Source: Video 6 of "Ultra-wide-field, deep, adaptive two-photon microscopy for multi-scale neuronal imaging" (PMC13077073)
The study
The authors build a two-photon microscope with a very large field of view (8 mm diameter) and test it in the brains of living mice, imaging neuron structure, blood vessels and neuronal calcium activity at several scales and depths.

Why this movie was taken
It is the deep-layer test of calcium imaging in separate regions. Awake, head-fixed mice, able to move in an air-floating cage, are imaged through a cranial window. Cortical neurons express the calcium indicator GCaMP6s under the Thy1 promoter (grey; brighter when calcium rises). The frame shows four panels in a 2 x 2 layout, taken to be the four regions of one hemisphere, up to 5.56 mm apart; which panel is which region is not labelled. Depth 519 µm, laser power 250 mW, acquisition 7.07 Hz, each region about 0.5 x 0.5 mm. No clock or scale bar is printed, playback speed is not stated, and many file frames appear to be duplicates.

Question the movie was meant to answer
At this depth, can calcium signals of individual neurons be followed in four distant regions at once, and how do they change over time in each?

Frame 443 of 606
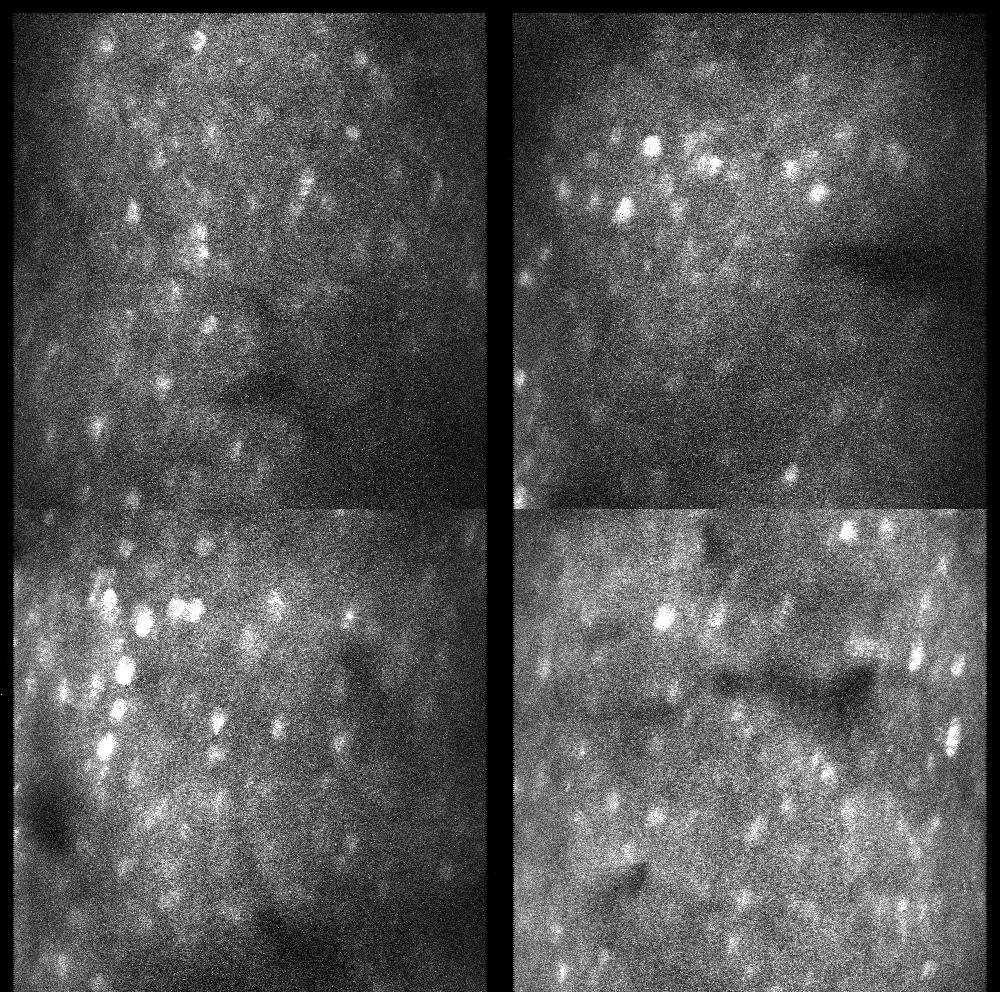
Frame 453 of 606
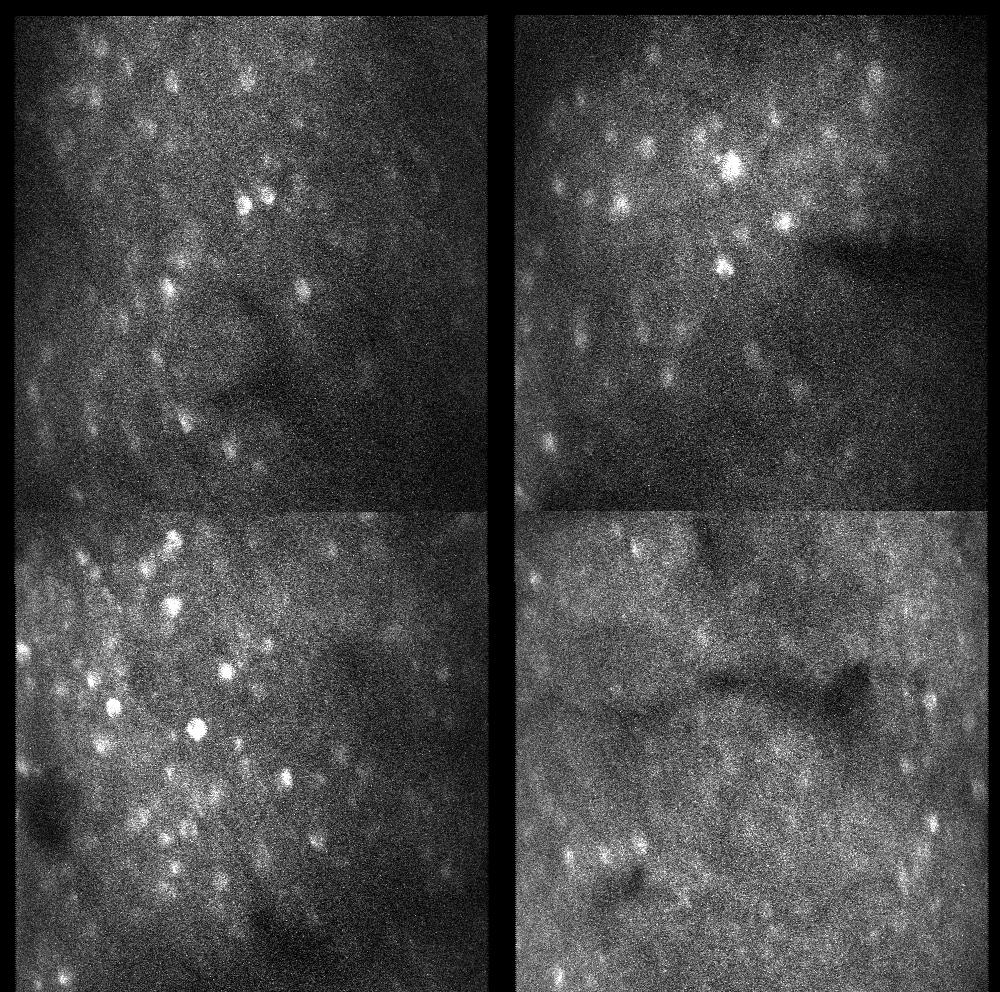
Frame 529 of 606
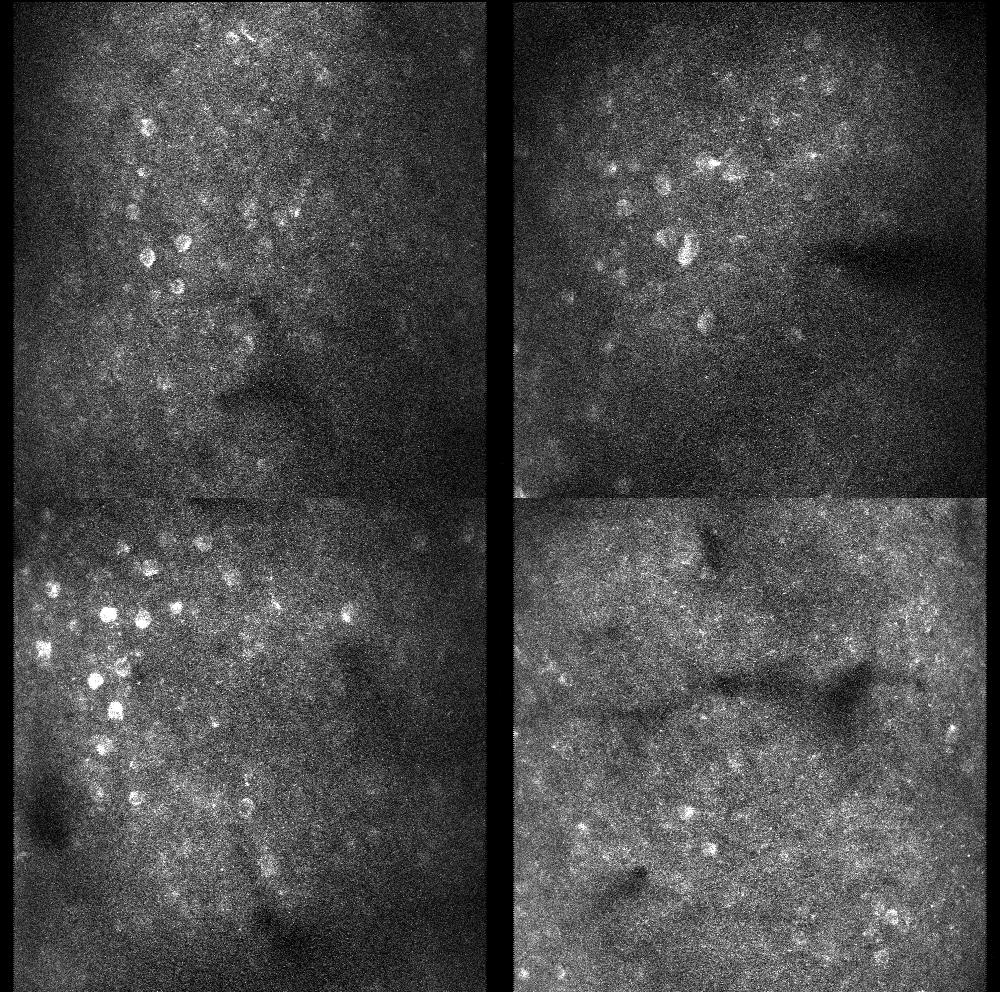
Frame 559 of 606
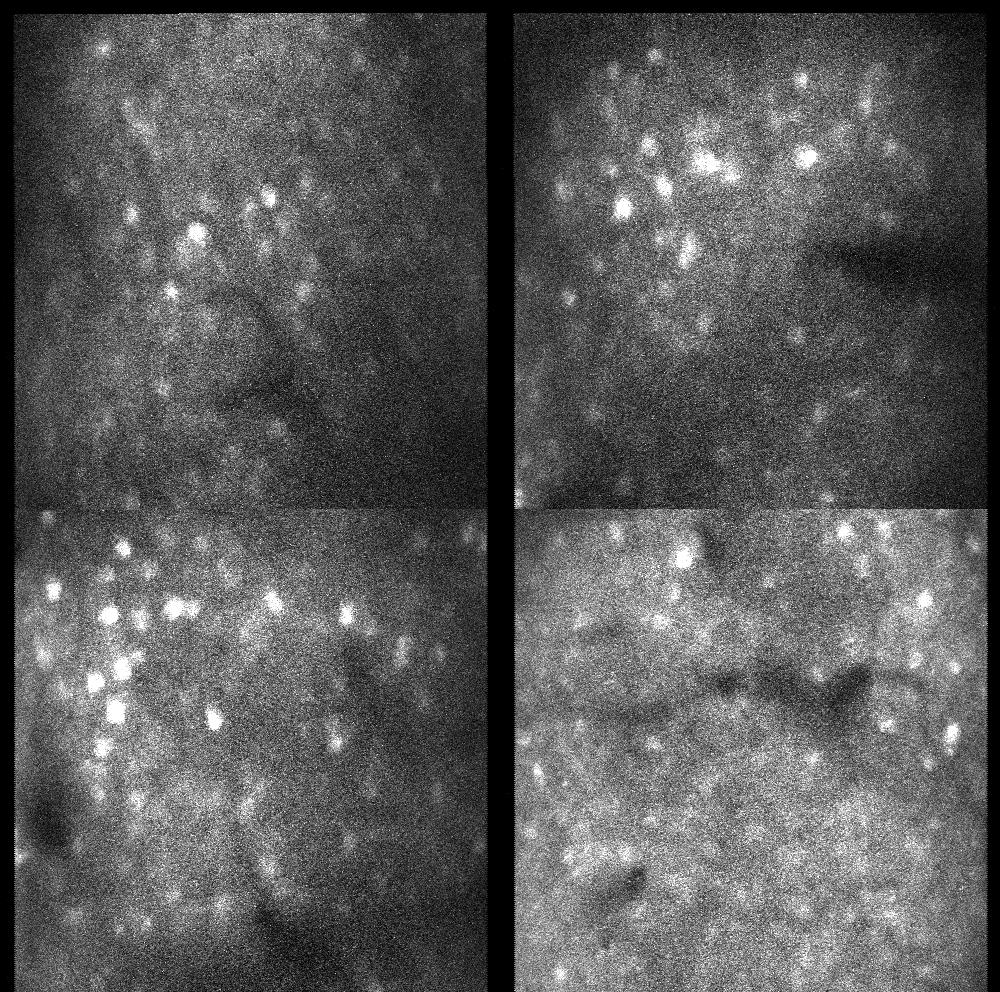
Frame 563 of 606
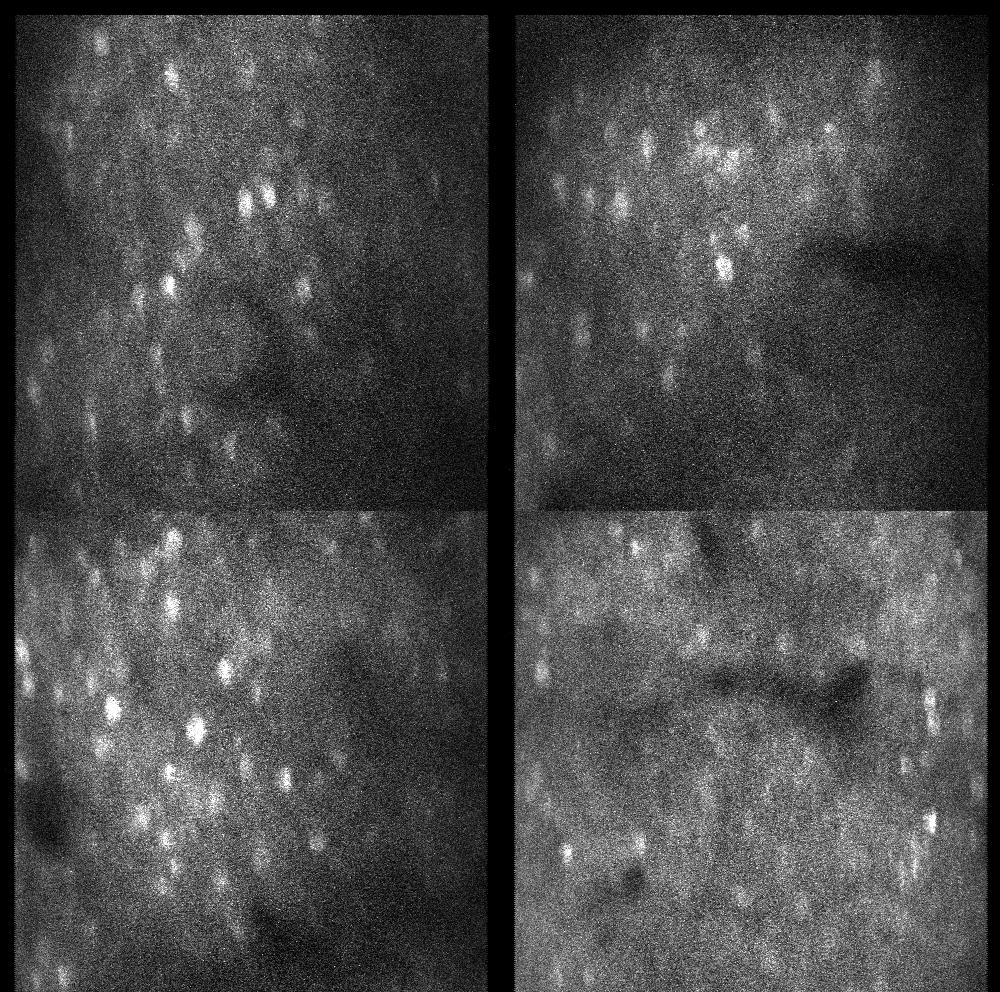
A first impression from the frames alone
The lower-left foursome is back in view while most of the upper-right group stays dark, then both brighten. Seen: after the first movement, foursome cells are visible in their usual places at 466, 484, 501 and 518 while the upper-right has only one or a few prominent cells. At 529 the foursome becomes much brighter in place and many upper-right cells appear. Inference: if a single depth explained the paired appearance, return of the foursome should also bring the upper-right group. The dissociation leaves room for real recruitment at 529. Differential depth through brain tilt remains possible. This stretch may be the best in the movie for separating firing from focus.

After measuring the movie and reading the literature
Two cortical groups flash together without visible refocusing
After the brain briefly shifted out of focus, neurons in two separately imaged deep cortical regions lit up together, using mostly the same cells as before the shift and with no refocusing step that we could detect, so the flash is probably real shared activity of an already known kind.

The main limits first: depth was inferred from image texture, not measured, and this recording has no speed trace. Whether small axial movement contributes, and what drives the burst, remain untested.

The reader saw four lower-left neurons return after the first brain movement while the upper-right group stayed dark, then both brightening at 529, and asked whether this was firing or refocusing.

The joint brightening is real. At 527, 30 of 80 upper-right and 29 of 80 lower-left cells exceed threshold, against 1 and 2 at 525; 529 is decay. The sequence described is not right. Both regions already burst together at 471 and 513, and the stills fell in gaps. Between 465 and 555 no frame has a lower-left burst without an upper-right one. Two of the foursome do stay brighter than before, but they were so before the tissue shifted.

Is it focus? A background-texture index detects both excursions in all four regions and then returns slowly, in parallel. At 527-529 it changes by -0.01 and -0.03, within scatter of 0.06, predicting under one brightness unit against 20-25 observed. Without any template, burst frames resemble quiet neighbours as much as these resemble each other, whereas excursion frames do not. The cells are familiar: 25 of 30 and 21 of 29 were lit at frame 105, twice chance, and 29 of 30 and 27 of 29 in at least one of ten earlier joint frames.

Some results point the other way. The leading texture component follows the bursts (r up to 0.71), as neuropil activity would produce, but so might slight axial movement; with axial resolution near 11 um this could escape notice. The same-cell result fails in the upper-left panel (3 of 14) and is weak in the lower-right (5 of 11). Before the excursion, 9 upper-right-only and 7 lower-left-only burst frames accompany 10 joint ones, so the regions are coupled, not locked.

I therefore keep a narrow claim: in upper right and lower left, the 527-529 rise is mainly activity, about 88%. The reader's conclusion stands in part; the dissociation used to argue for it does not. The stated refutation, a depth step, was looked for and not found.

Biologically this is ordinary. The source reports higher coactivity between regions during movement (Fig. 5, Supplementary Figs. 8-9), and another mesoscope study shows near-global synchrony in walking with vessel controls. The two shallow movies show shared bursts too. Tighter coupling after the excursion (0.93, against at most 0.84 in earlier windows) is a lead from one recording only.

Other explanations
A. Step back to the usual plane at 527-529 (about 3%). For: residual offset about 0.2 after the excursion; baseline changes follow displaced-plane brightness (rho 0.46-0.57 in UL, UR, LL; 0.29 in LR). Against: decay is slow without a step at 527; bursts occur at 471 and 513 with the offset present.
B. Small behaviour-locked axial movement adding to real activity (about 25% that it contributes, about 5% that it dominates). For: burst-tracking texture component. Against: same cells as before, texture correlation at quiet level. Paper gives axial resolution of about 10-14 um, so movements of a few um could pass unseen.
C. Differential tilt hiding UR (about 3%). Against: UR and LL offsets run together (0.19/0.22, then 0.08/0.14).
D. Laser, gain or display change (about 1%). Against: LR neuropil does not rise (109 to 105) while UR (64 to 79) and LL (83 to 99) do.
E. New ensemble after movement. Against: 29 of 30 and 27 of 29 cells were lit in earlier bursts.
F. The two persistently bright foursome cells: tonic activity or offset, undecided; onset before the excursion argues against offset alone.

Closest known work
Nearest opened: PMC11136495, GCaMP6s two-photon mesoscope: near-global synchrony in walking bouts, argued not to be motion using vessel and non-ROI controls. Same phenomenon and argument; differs in setup, and has behaviour traces. PMC13077073 (source, opened): locomotion raises coactivity between distant regions. PMC7318612 (opened): axial movement in locomotion confounds signals; measured with a z reference volume, missing here. PMC8599611 (opened): four-region imaging, no comparable burst in the passages found. Abstract only: PMC6565743 (L5 activity rises with running), PMC8376248 (recurring ensembles). Left as new: only this instance, a burst reusing its earlier cells after a focus shift.

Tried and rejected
Duplicates: none among kept frames. Lateral shift: at most 1.4 px over the sampled frames 461-537, at most 0.6 px at 521-537. Correlation to a reference including cells falls in bursts, so it was replaced by non-ROI texture. Soma width alone did not separate the planes well; elongation did. Template-free components are not clean depth measures because they follow activity. LL index change -0.09 from 527 to 529 follows the peak. Pattern match is not unique to flagged bursts: unflagged earlier frames have median r near 0 but reach 0.79 (UR) and 0.64 (LL), probably sub-threshold bursts of the same cells; cell overlap was therefore also counted.

